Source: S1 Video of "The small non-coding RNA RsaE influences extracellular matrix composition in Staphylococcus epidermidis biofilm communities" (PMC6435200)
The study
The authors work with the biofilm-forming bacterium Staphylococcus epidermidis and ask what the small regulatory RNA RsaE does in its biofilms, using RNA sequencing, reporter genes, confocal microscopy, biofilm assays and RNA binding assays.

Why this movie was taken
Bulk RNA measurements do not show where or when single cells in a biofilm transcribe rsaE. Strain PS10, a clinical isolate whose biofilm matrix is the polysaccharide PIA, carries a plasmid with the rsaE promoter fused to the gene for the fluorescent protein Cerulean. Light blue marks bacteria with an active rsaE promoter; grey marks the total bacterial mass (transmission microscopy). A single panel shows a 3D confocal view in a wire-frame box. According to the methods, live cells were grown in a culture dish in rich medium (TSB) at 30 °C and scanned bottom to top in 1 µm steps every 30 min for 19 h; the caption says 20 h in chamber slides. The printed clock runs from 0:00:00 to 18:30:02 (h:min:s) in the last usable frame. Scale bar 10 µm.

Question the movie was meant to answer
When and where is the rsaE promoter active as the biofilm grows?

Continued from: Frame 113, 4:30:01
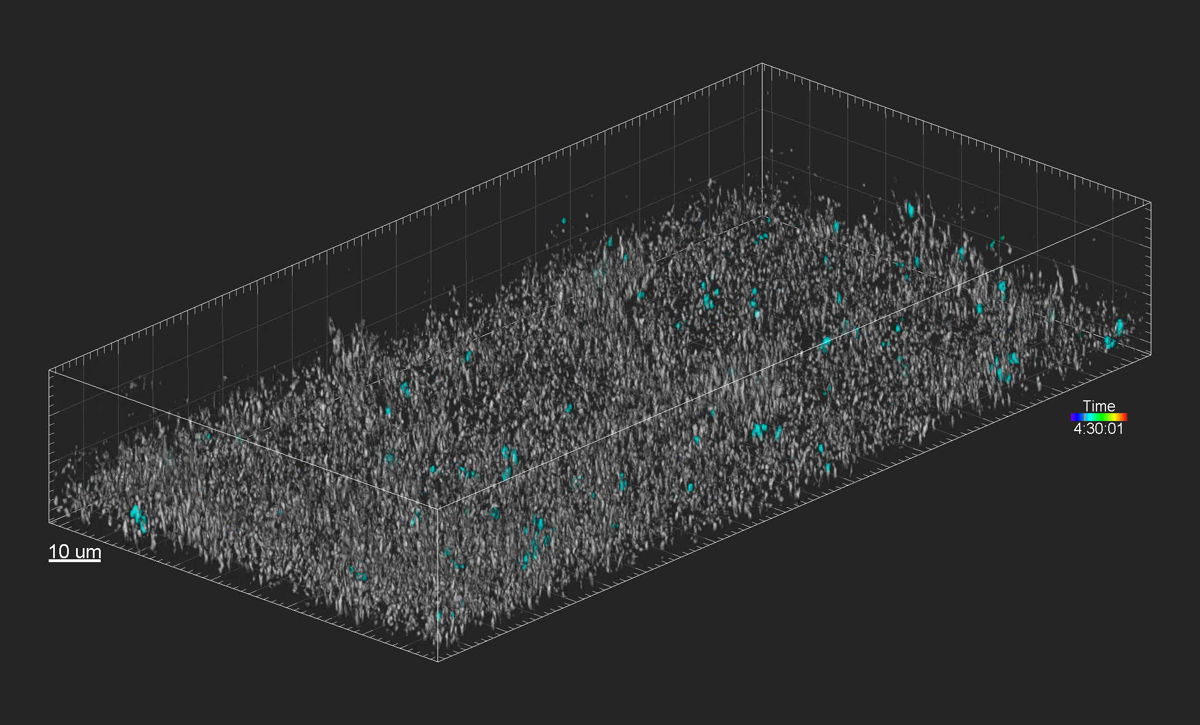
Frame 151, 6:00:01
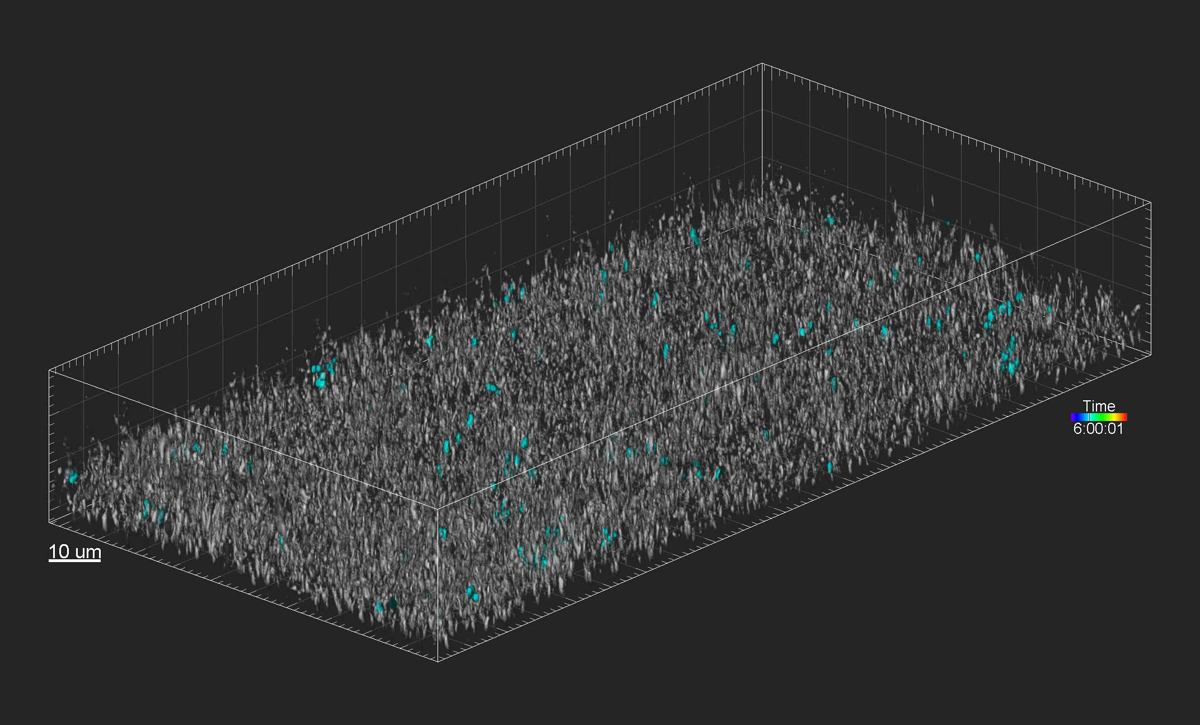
The founding layer is consolidating: the bacteria close the last thin patches, including the far end, and the tall outcrop on the far long side levels out. Most of this filling is complete by about 5:00, and afterwards the lawn hardly thickens, although an hour should allow roughly one more division. Some daughters are therefore probably lost to the medium, or denser packing is hidden in this crowded transmission signal.

Cerulean-positive spots rise from almost eighty to nearly a hundred, spread across the lawn without an obvious preference for centre, edge or depth, and are still a small minority. In the last half hour about two in five keep their positions, against roughly one in ten up to 5:00, and the texture of the whole bacterial layer also becomes more alike from scan to scan. Better anchorage of the entire lawn, perhaps by crowding and PIA, would explain this, making inheritance and local switching likelier sources of later positives. The group behind the near corner persists, while the far-end cluster extends. Arrival has not stopped, however: a compact positive group appears abruptly at the far long side.

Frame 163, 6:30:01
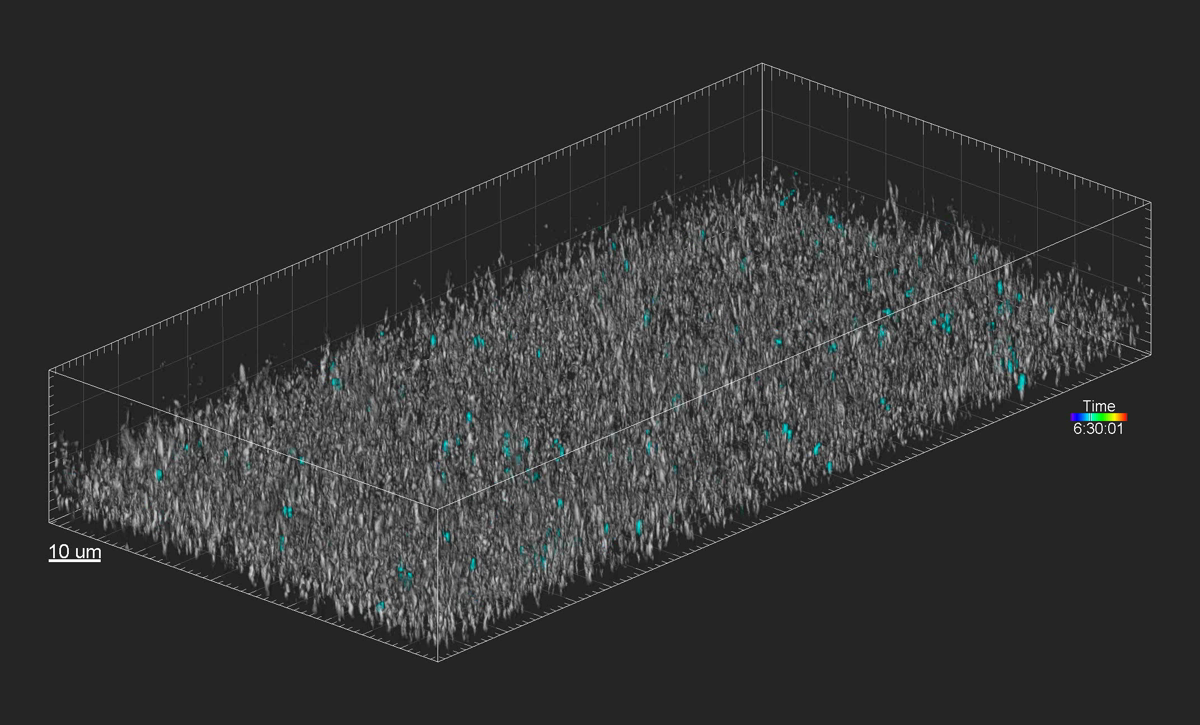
The bacteria fill most of the remaining gaps in their lawn within half an hour, through the middle and along the near long side, with little gain in height. Division within the layer is now a plausible main source, though settling cells and a stronger transmission signal could contribute.

Visible Cerulean-positive spots slip from nearly a hundred to about eighty-five, many fainter, yet the companion recording of the same field, without the bacterial mass in front, shows them rising from about ninety to over a hundred. The fall here is therefore masking by the denser lawn, not a shrinking rsaE-active population. The fading of the group behind the near corner is probably masking too. The compact positive group at the far long side is reduced to a remnant and the far-end cluster has thinned, which fits loose labelled clumps coming apart.

Nearly two in five visible positives hold their places, and almost three in five when both recordings are combined, so the lawn's hold on its cells continues to tighten. Bright new ones still appear along the near long side, so turnover has not stopped. Denser packing has not switched on rsaE broadly.

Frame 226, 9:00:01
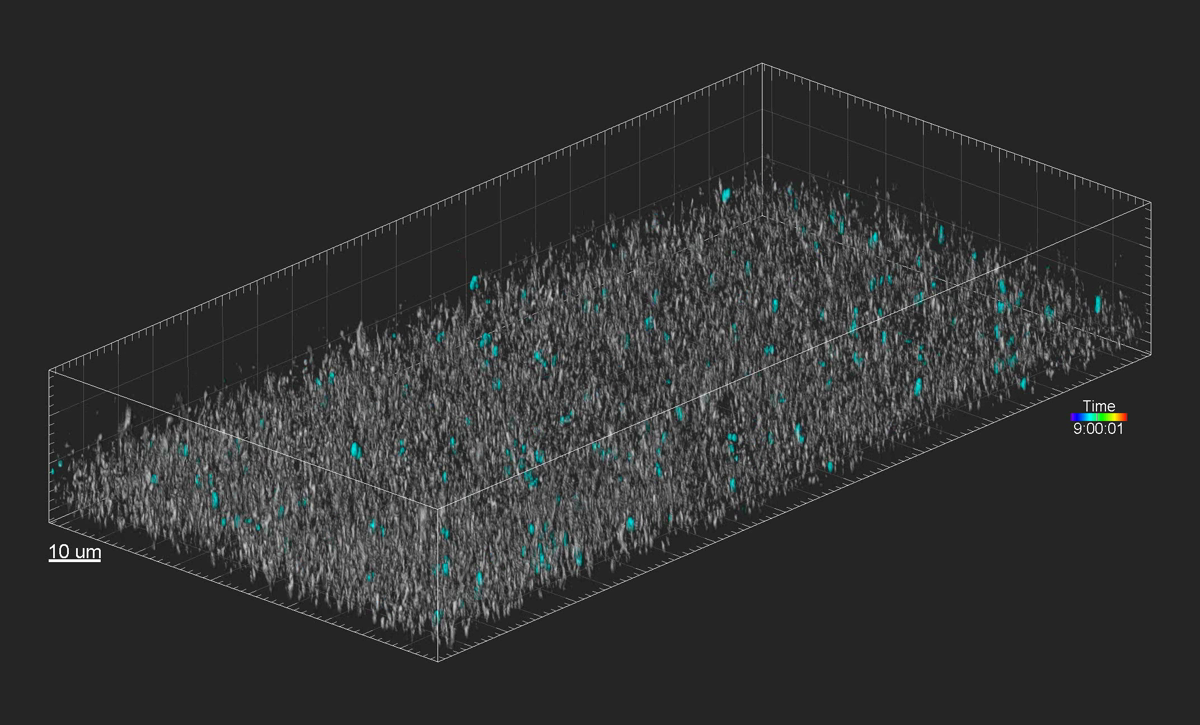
The rsaE-active minority is settling into fixed places in an established lawn, and the apparent surge in its size is mostly a matter of visibility. Positive spots stay near eighty-five until 7:30, then climb to about 140 by 9:00 while the grey mass in front of them thins by about a fifth. In the companion recording, free of that mass, they already number nearly 120 at 7:30 and are still there at 9:00. Accumulating extracellular DNA increasingly covers cells in that recording, so some real gain is possible, but a sharp activation step is not supported.

Two groups behind the near corner and a cluster toward the far short side keep their places and strengthen over successive scans, which unmasking and renewed transcription could both produce. By 9:00 about seven in ten positives hold position from one scan to the next. They remain scattered among negative neighbours, so a shared cue such as nutrient or oxygen depletion could at most raise each cell's chance of switching on.

Traffic continues: a bright compact group appears in the far half at 7:30 and is gone by 8:00. The grey mass looks sparser by 9:00, perhaps because transmission contrast falls as cells overlap or the medium clouds; cell loss is unproven.

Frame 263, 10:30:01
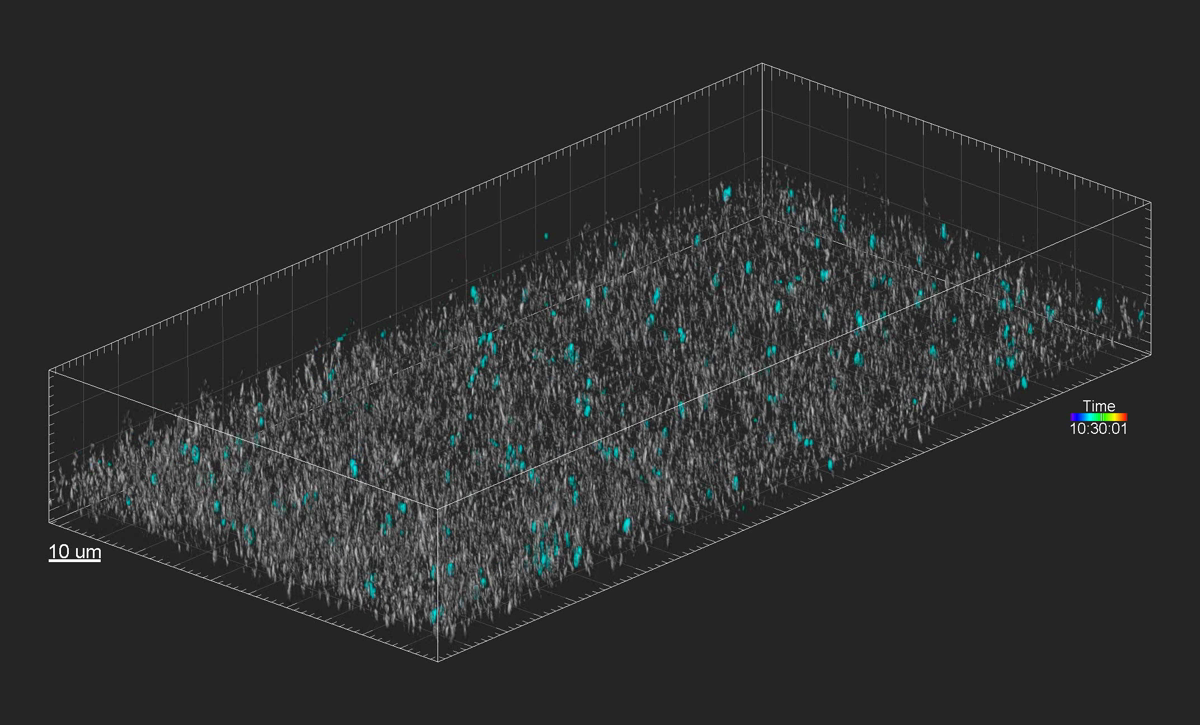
Most of the rsaE-active cells are now anchored residents. About three quarters of Cerulean-positive spots hold their places from one scan to the next, and over six in ten through the whole 90 minutes, including the groups behind the near corner, the single bright cell on the near long side and the cluster toward the far short side. The group nearest the corner brightens, which fits continued local transcription with inheritance by daughters, or less masking as the grey thins. Each division should halve inherited Cerulean, so a truly steady or rising signal means either renewed synthesis or slow growth.

Total positives stay near 140 to 150, so the rise seen by 9:00 has slowed. Some local groups change: near the far long side a small group of positives gains a short curved chain by 10:30, too quickly for division alone, and a mid-lawn group changes shape between scans, by division, rearrangement or new switching.

The grey mass thins further, mainly in the middle and far half. Random detachment should remove positives too, but they persist, and the negative cells that remain visible also keep their arrangement, so falling transmission contrast is the likelier cause. The apparent active fraction therefore remains uncertain.

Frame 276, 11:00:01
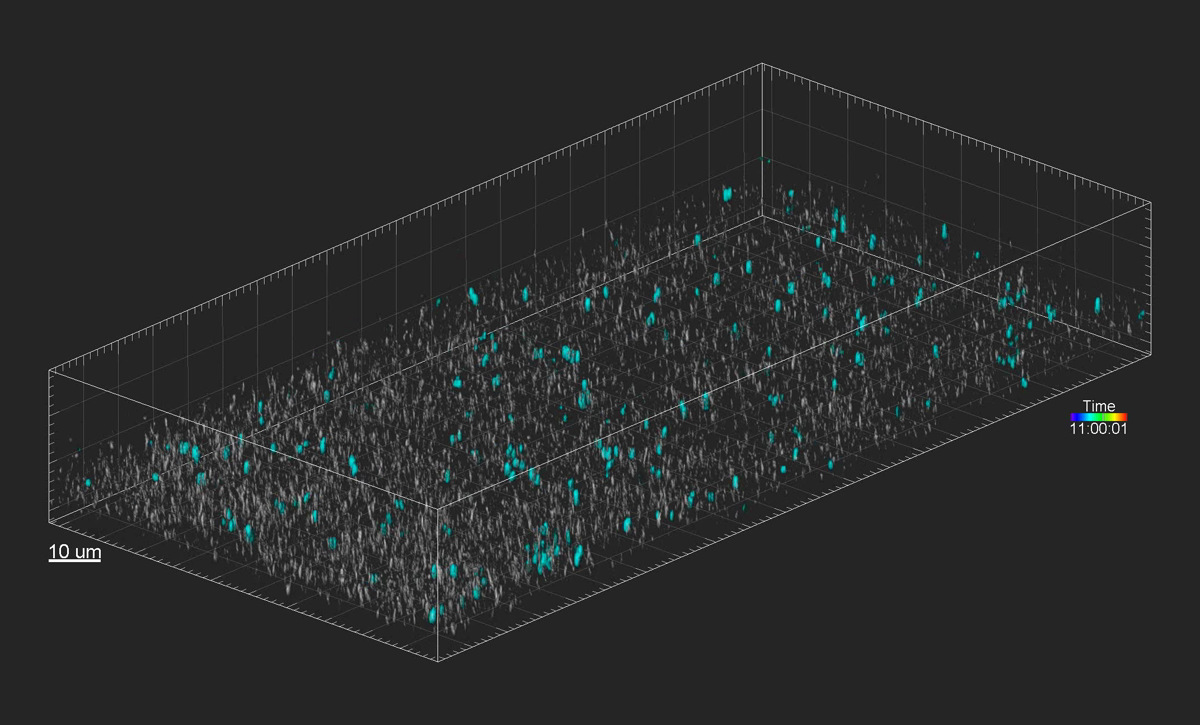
The rsaE-active cells hold their ground while the visible bacterial mass drops steeply within half an hour, most strongly in the middle and far half. Cerulean-positive groups behind the near corner, in mid-lawn and toward the far short side stay in place, and several look larger and brighter. The negative cells still visible also keep the arrangement they had at 10:30. Falling transmission contrast, perhaps from a clouding medium or overlapping cells, therefore seems the main cause of the drop; some detachment remains possible.

The number of positives does not change, at about 150, although the visible area of their signal grows by a third. The companion recording shows no matching brightening, so this is mostly unmasking by fewer grey cells in front, not renewed transcription. In S. aureus, rsaE depends on the oxygen- and nitric oxide-sensing SrrAB system (PMC4409812); oxygen depletion could contribute to activity here but is not measured.

The curved chain of half an hour ago has gone, leaving the small group it had joined, and a bright group near the near short side has faded, so local rearrangement or loss continues. A chain that comes and goes within an hour was probably loosely attached.

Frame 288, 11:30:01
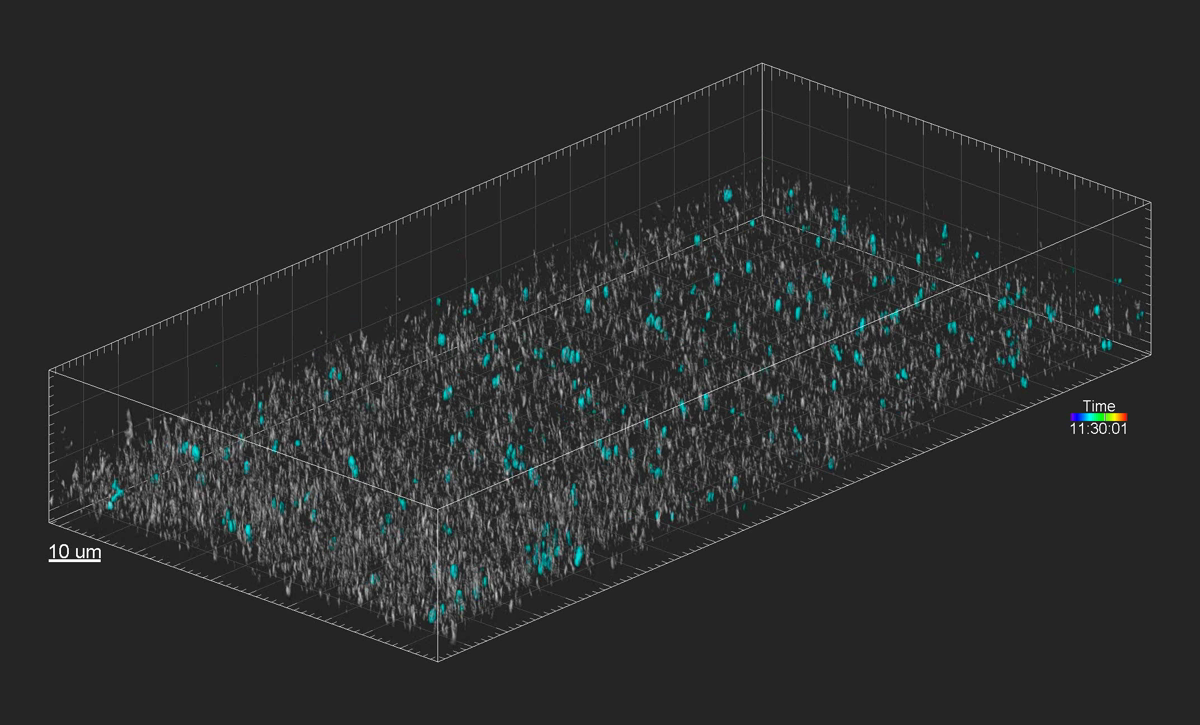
The resident rsaE-active population is essentially unchanged, while the apparent bacterial mass rebounds across the whole lawn within half an hour. That is faster than division should allow at 30 °C, and the anchored Cerulean-positive cells do not shift. The rebound therefore supports the view that much of the dip at 11:00 was lost transmission contrast rather than detachment, although settling cells could add to the recovery.

Positives number about 160, and four in five hold their places. The cluster behind the near corner, the mid-lawn groups and the cluster toward the far short side persist, but several spots in the near half look fainter as grey cells reappear around them, which again points to masking and unmasking, not to changes in transcription.

Some turnover continues. A compact, branched positive group appears where the near short side meets the far long side, in place of little more than a faint spot. Such sudden assembly fits an arriving or displaced labelled clump better than division, though switching on together remains possible.

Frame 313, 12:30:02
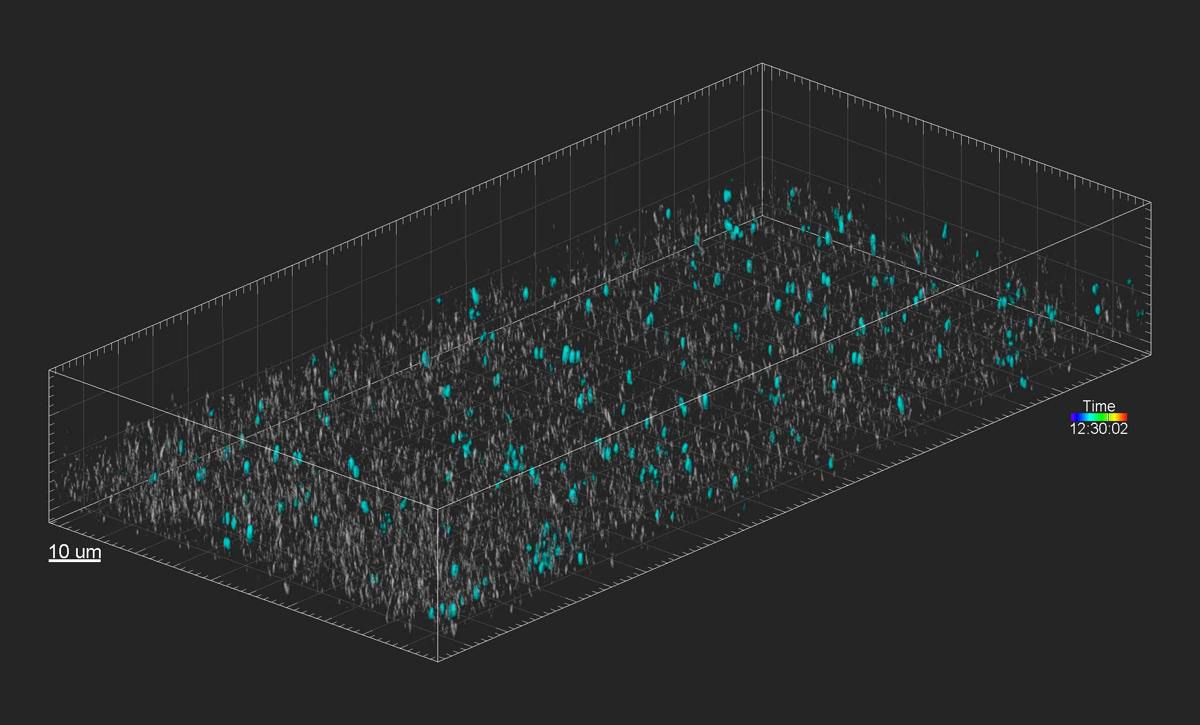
The anchored rsaE-active cells stay put and keep their label while the apparent bacterial mass swings in both directions, denser at 12:00 and then much sparser by 12:30. The cluster behind the near corner, the mid-lawn groups and many single positives hold their places through both swings. Neither division nor wholesale detachment fits this, so the grey signal is now an unreliable measure of cell number, and the active fraction stays uncertain.

Positives number about 160 to 175, four in five of them kept at each scan. The mid-lawn row looks stronger at 12:30, but unmasking could again contribute. At the near corner, a short row of positives has formed by 12:00 and persists, by division, local switching or arrival.

A mobile minority coexists with these residents. The branched group seen at 11:30 is gone by 12:00, supporting a loosely attached labelled clump. Another compact group appears near the far long side at 12:00 and leaves by 12:30, when a new one sits near the far corner; whether it is the same clump cannot be told.

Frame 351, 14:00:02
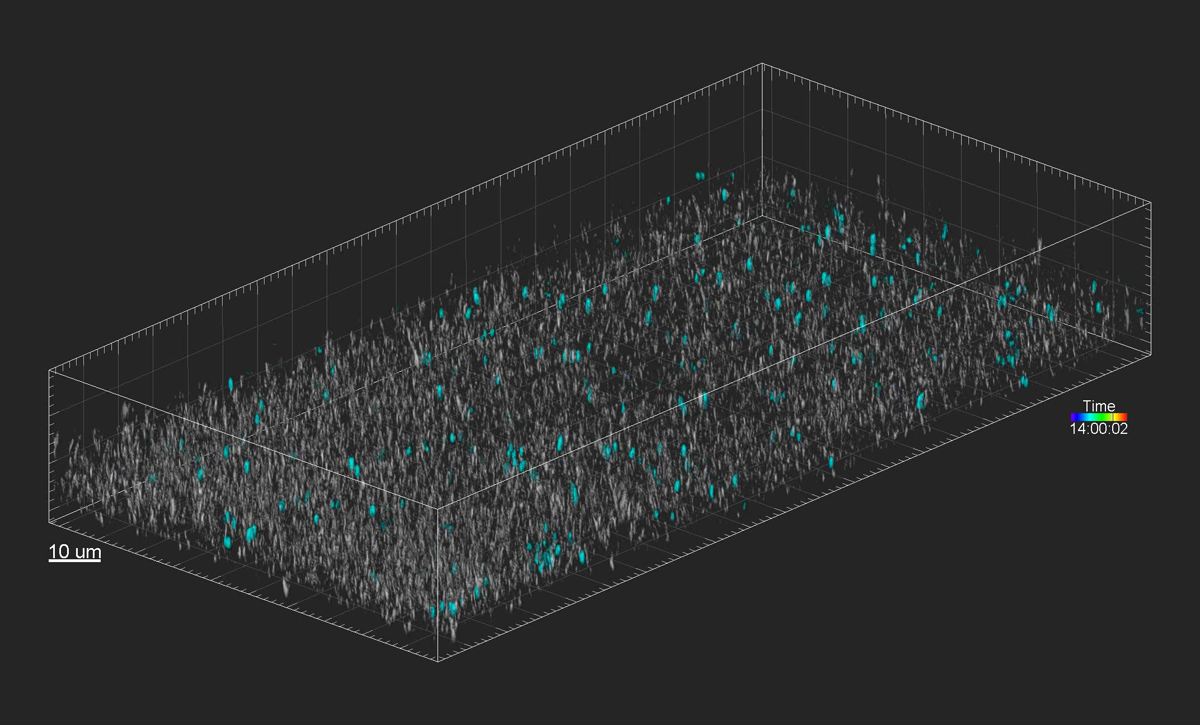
The anchored rsaE-active cells mostly keep their places and group sizes, suggesting they divide slowly or shed daughters. The mid-lawn row still resolves as a pair beside about three cells after 90 minutes, the cluster behind the near corner has not clearly expanded, and the near-corner row persists. Slow division would preserve Cerulean without much new transcription, so steady signal need not mean an active promoter. Growth restraint would be compatible with RsaE dampening metabolism, but the movie cannot show that link.

Apparent bacterial mass stays low until 13:30, then surges across the lawn by 14:00, again too fast for division alone and without displacing residents. Positives stay at about 170 throughout, and nearly three quarters of those seen at 12:30 are still in place. By 14:00 each shows less area, and the mid-lawn row fades in place as grey returns; the companion recording shows the row as bright as before, so this is masking.

Mobile clumps continue: the far-corner group is gone by 13:00, and two compact far-half groups at 13:30 are gone by 14:00.

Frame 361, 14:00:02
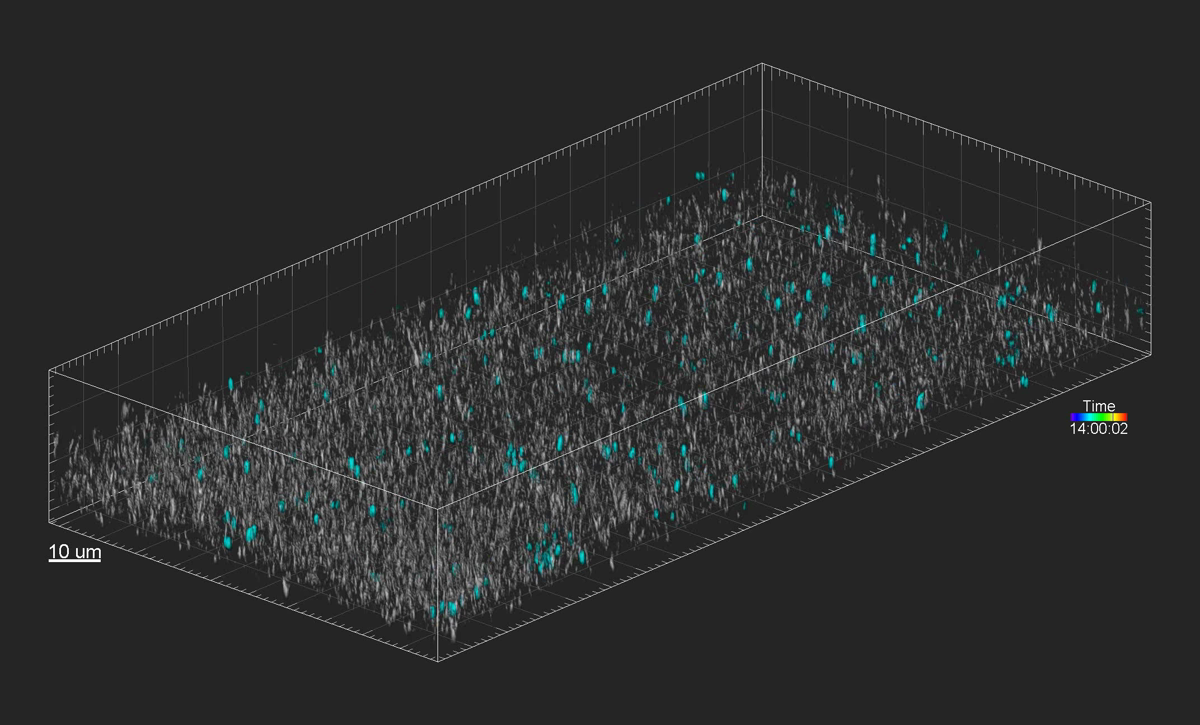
No biological time has passed: the clock still reads 14:00:02 and every Cerulean-positive cell and its negative neighbours are the same, so this is the same scan shown again. The match therefore adds no evidence for anchorage, Cerulean stability or continued rsaE transcription.

The state at 14 h stands as described. The rsaE-active cells are a scattered minority in a mostly negative lawn, singly or in small groups such as the cluster behind the near corner and the mid-lawn row, which is veiled by the returned grey mass and has not lost its Cerulean.

